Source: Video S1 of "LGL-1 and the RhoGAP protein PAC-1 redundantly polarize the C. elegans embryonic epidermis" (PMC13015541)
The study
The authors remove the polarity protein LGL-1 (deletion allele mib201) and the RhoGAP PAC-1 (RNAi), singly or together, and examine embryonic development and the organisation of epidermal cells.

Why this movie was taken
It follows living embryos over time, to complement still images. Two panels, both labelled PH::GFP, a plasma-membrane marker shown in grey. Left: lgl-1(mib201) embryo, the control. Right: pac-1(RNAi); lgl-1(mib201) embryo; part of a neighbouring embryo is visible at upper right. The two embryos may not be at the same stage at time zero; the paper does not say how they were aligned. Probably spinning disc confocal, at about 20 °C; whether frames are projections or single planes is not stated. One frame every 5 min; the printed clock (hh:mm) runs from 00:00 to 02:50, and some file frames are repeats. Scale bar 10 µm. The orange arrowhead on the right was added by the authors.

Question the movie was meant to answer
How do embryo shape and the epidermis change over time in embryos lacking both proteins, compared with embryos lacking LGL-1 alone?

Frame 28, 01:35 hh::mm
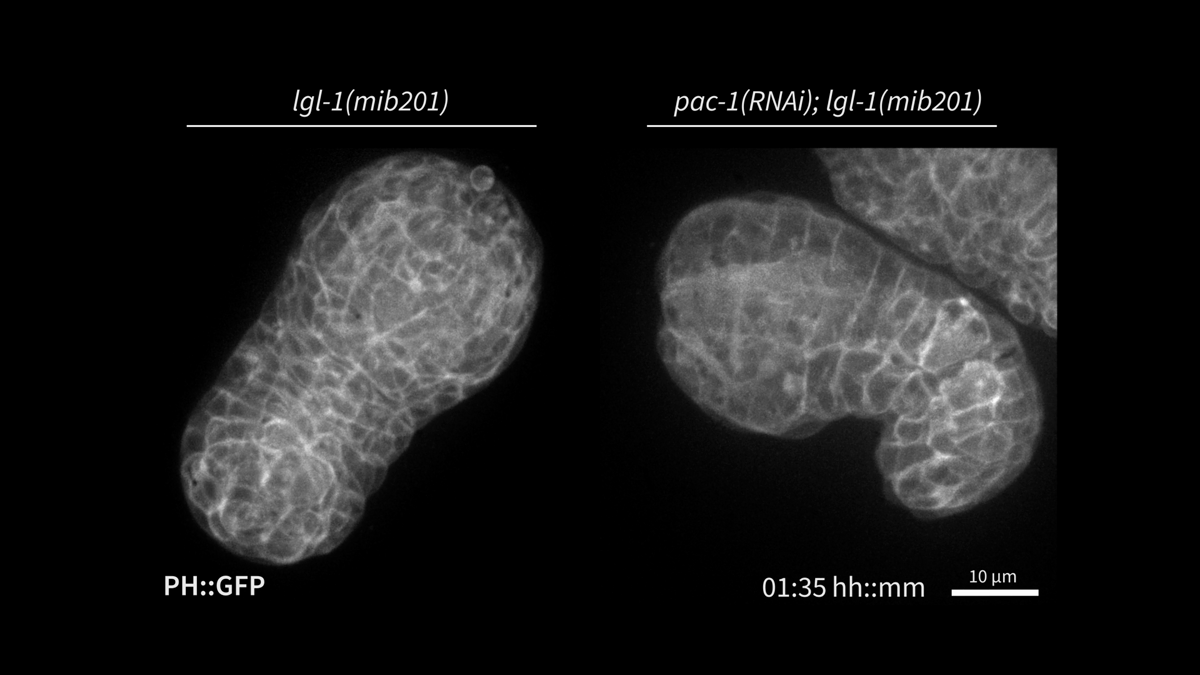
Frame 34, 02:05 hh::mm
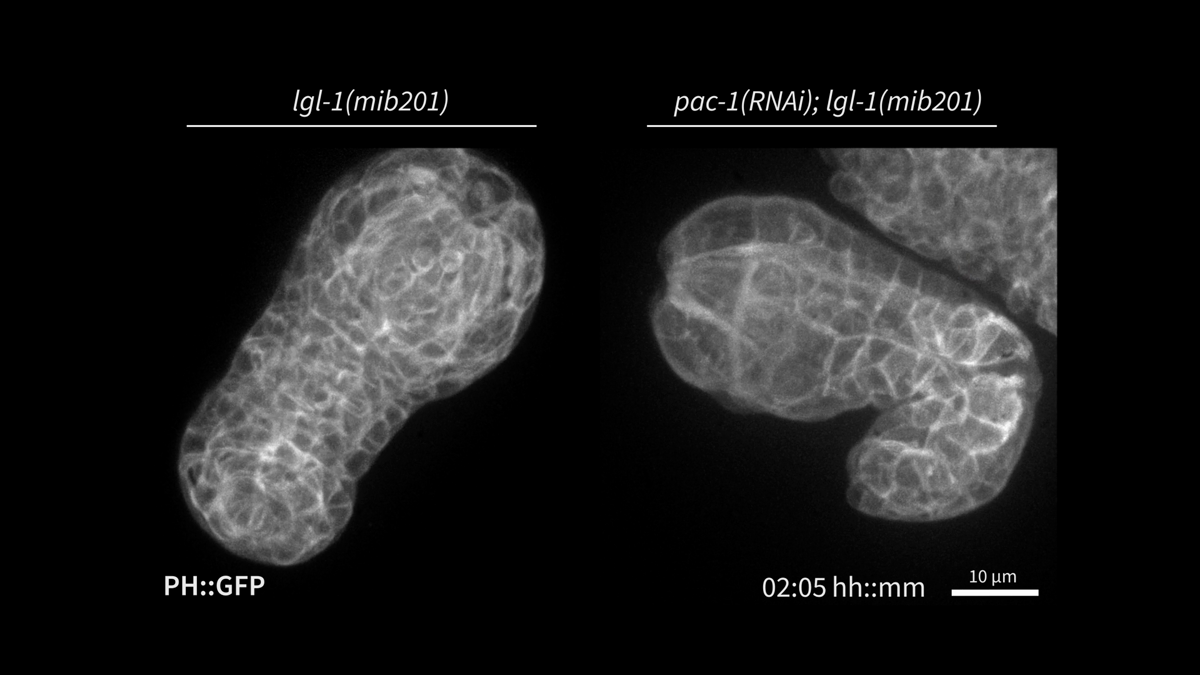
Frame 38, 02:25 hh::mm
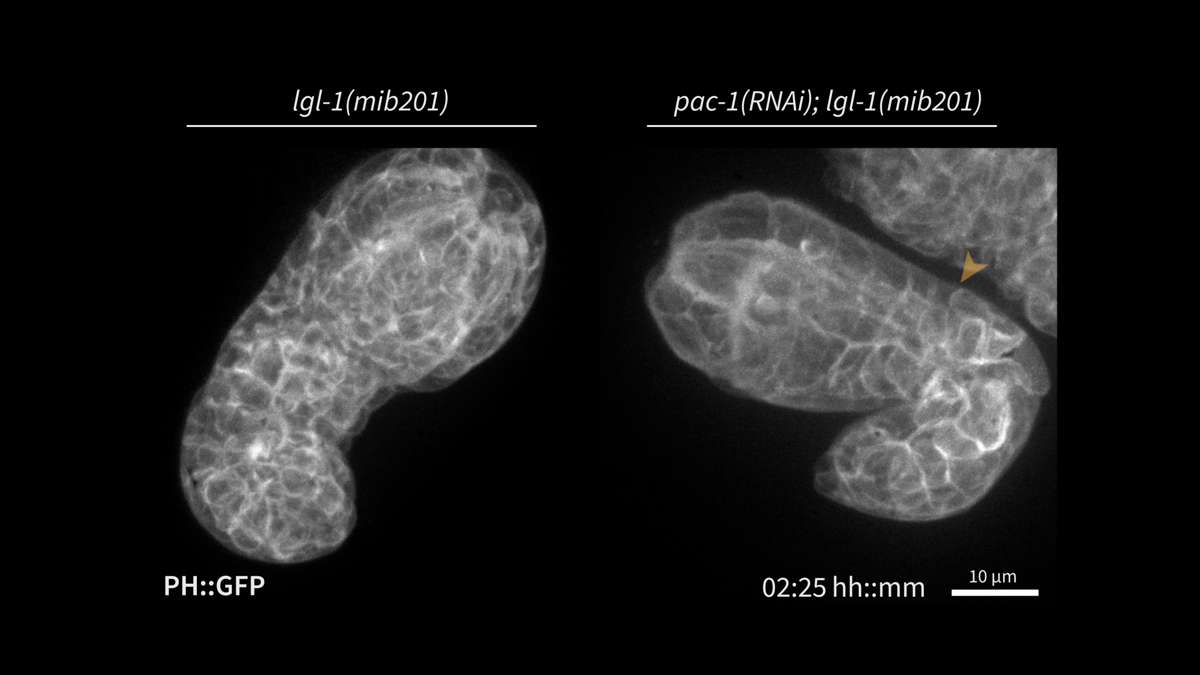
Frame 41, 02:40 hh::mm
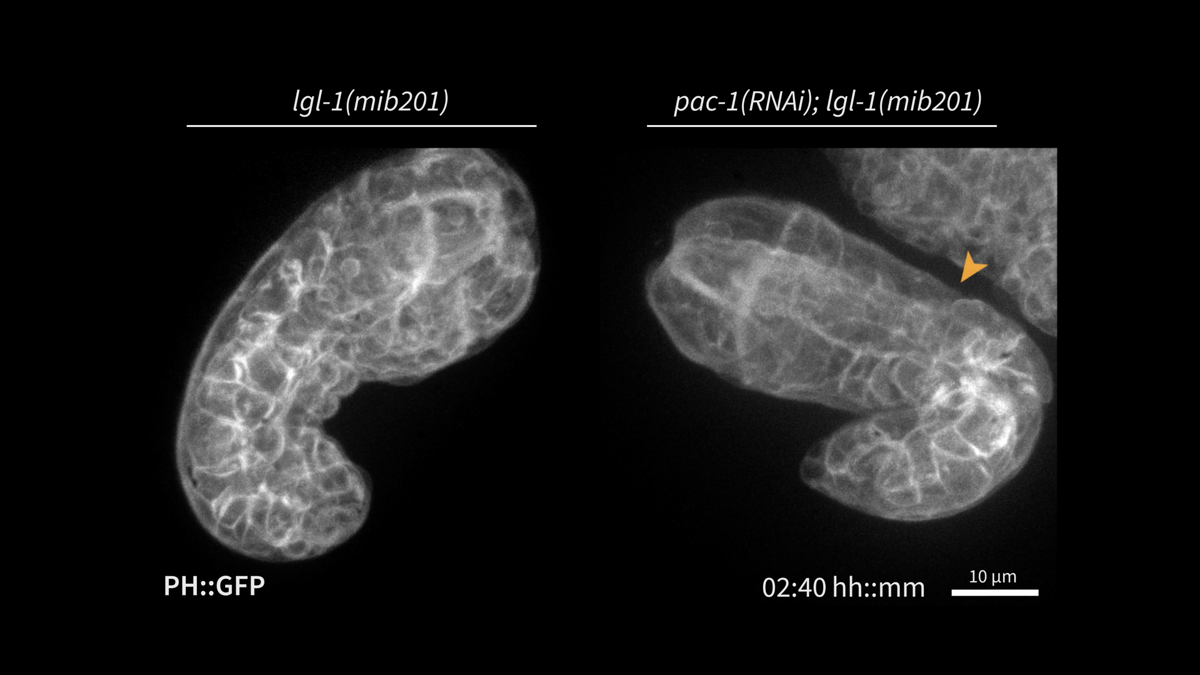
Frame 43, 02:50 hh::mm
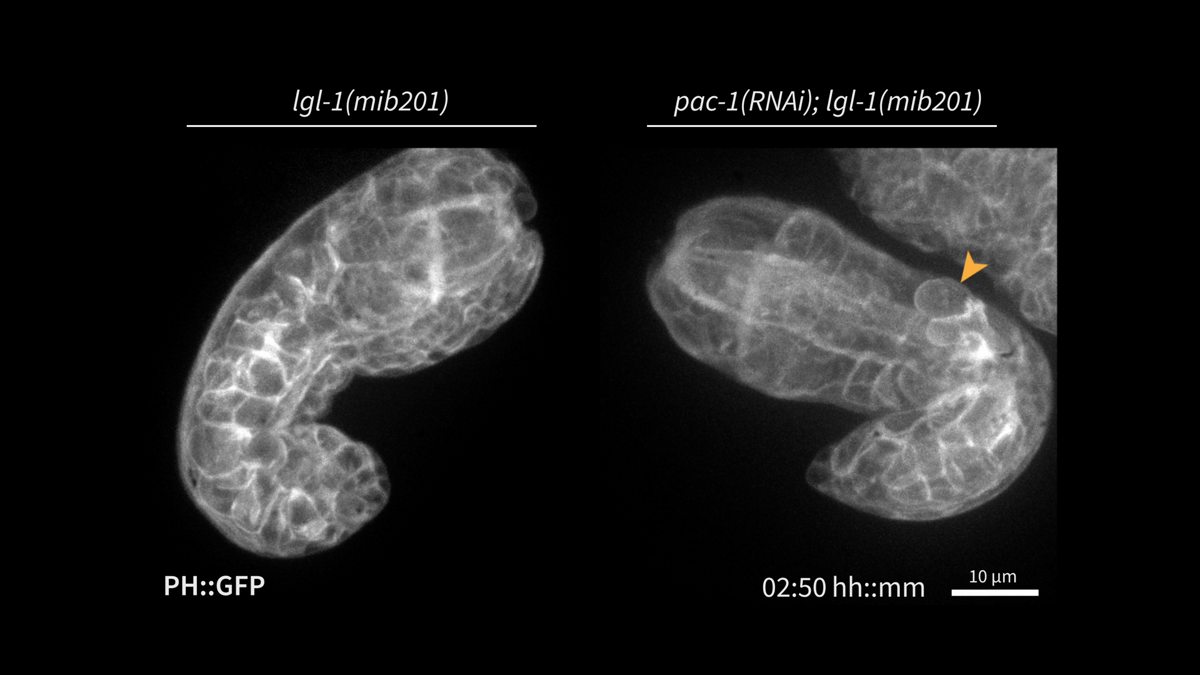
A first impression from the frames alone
Dorsal body swells, fades, then returns larger with a second lobe, without open rupture. Seen: a round membrane profile under 2 µm wide appears by 02:15 and grows to about 4 µm at 02:25 and over 5 µm at 02:35. It is less distinct at 02:40, then is about 6 µm across at 02:45-02:50, shifted headward, with a lower second lobe and very bright membranes bunched at its base. Known: epidermal actomyosin raises internal pressure during elongation, and PAC-1 supports junctions. Inference: an internal cell may be squeezed through a weak point in steps, so failure may be intermittent and partly reversible rather than a single tear. A rounding epidermal cell or a focus change at 02:40 could look the same.

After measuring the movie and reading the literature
Marked rupture bulge grows, with one ambiguous dip
In one worm embryo lacking two polarity proteins, a rounded bulge grows on the back at the spot the authors mark as a skin rupture; it looks smaller in a single frame, but the embryo's insides shift at that time, so a true reversal is not shown.

The decisive test, z-stacks or faster imaging with junction and tissue markers, could not be run. Whether the bulge truly shrinks, and what tissue it is, therefore remains open.

During elongation the worm epidermis squeezes the embryo into a tube, so weak skin can burst. The authors report arrest at about 2-fold with bulging and rupture when LGL-1 and PAC-1 are both missing, and their arrowhead marks 'epidermal rupture and expulsion of internal organs'. The first reader's body is the object under that arrowhead.

In this one embryo the bulge is real. It grows from about 2 µm at 02:15 to 4 µm at 02:30 and 5.5 µm at 02:50, and gains a second lower lobe with bright membranes at its base. Nothing is seen outside the embryo outline before the movie ends. That does not contradict rupture: a cell may already have crossed a gap, and the recording was longer than the movie.

The claimed novelty is a fade and return. The profile does look smaller and flatter at 02:40: median area falls from 1016 to 757 px, and the dorsal outline independently drops 0.3 µm before rising again. But the rim does not dim, the area range at 02:40 overlaps the earlier sizes, and this is one dip in one embryo.

Movement is the likeliest cause, at about 0.6. The trunk makes its two largest sideways shifts, 7 and 9 px, into 02:40 and 02:45, while the neighbouring embryo stays still; head and bulge patterns change most between those two frames. Evidence also goes against this. At the shrinking step the bulge region is the best correlated of its series (0.69), and at 02:45 the embryo does not return to its 02:35 posture, so a simple twitch-and-return fails; a slow roll or progressive shift remains. A brief true retraction keeps about 0.25. Muscle movement is known from about 1.7-1.8-fold, but its role here is inferred.

A membrane marker alone cannot say whether the body is internal or a ballooning epidermal cell; dorsal epidermal surfaces are already more curved in this genotype. The other two movies cannot test the event. Fig. S2A shows a second embryo with an expelled dorsal mass, supporting expulsion but not its kinetics. Damaged regions with bulges that enlarge before rupture are known from apical-matrix loss.

Conclusion: a growing bulge at the authors' rupture site is confirmed and already reported; intermittent, reversible failure is not shown. The original z-stacks should settle 02:40.

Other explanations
1. Real, brief partial retraction followed by re-expansion (first reader): about 0.25 for the dip. For: area and outline height both fall in frame 41 with the chord ends nearly fixed, and internal correlation is not poor at that step. Against: one dip, one embryo, 0.3 µm in height, area within outline uncertainty, contents shifting at the same time.
2. Measurement noise alone: about 0.15 for the dip. For: overlapping area ranges. Against: the outline measure agrees.
3. Identity: an epidermal cell rounding or ballooning, about 0.15 and compatible with any reading of the dip. For: the body lies within the epidermal layer and outline, and dorsal epidermal apical surfaces are already more curved in this genotype (Fig. 3C-E). Against: second lobe and the authors' reading. Interior brightness is 96-107 against 84-93 for dorsal epidermis (measured in frames 37 and 39-43): not decisive.
4. Dying cell: under 0.05. A 2-2.5 µm ring in the dorsal head layer is clear in frames 36-37 and gone as a ring in 38, but does not keep growing.
5. Global focus jump or spliced frame: rejected by the neighbour's steady correlation.

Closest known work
PMC13015541 (source, passages and figures opened): same embryo and site, called rupture with expulsion; no size course and no dip. Left as new: only the unproven dip.
PMC5769628 (passages opened): nearest outside result. In sheath-depleted embryos a bulge coincides with a damaged region that enlarges before rupture (n=15/15). Same order, bulge then rupture; differs in cause (apical matrix) and stage (about 3-fold). No shrinking bulge in the passages read.
PMC5821396 (passages opened): RGA-2 RhoGAP depletion gives junction anomalies and rupture; no bulge kinetics.
PMC11189629 (passages opened): muscle contraction with rotation from 1.7-1.8-fold.
PMC4395870 (searched for bulge/rupture words; no match).

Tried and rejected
My first version said the dip was explained by motion (about 0.75). The added test weakened this: posture does not return in frame 42, the outline dip is independent of the body outline, and the shrinking step has no unusual loss of correlation; probability lowered. The earlier statement that head kinking alternates (41 and 43 kinked, 40 and 42 smoother) is visual only and does not track size, since the body is large in 43. First script failed; scale bar re-found. Single-seed outlines cut the posterior side, so 24 settings were used; frame 42 remained unstable. Flat sharpness cannot exclude rotation. Searches for transient or reversible herniation found nothing specific.

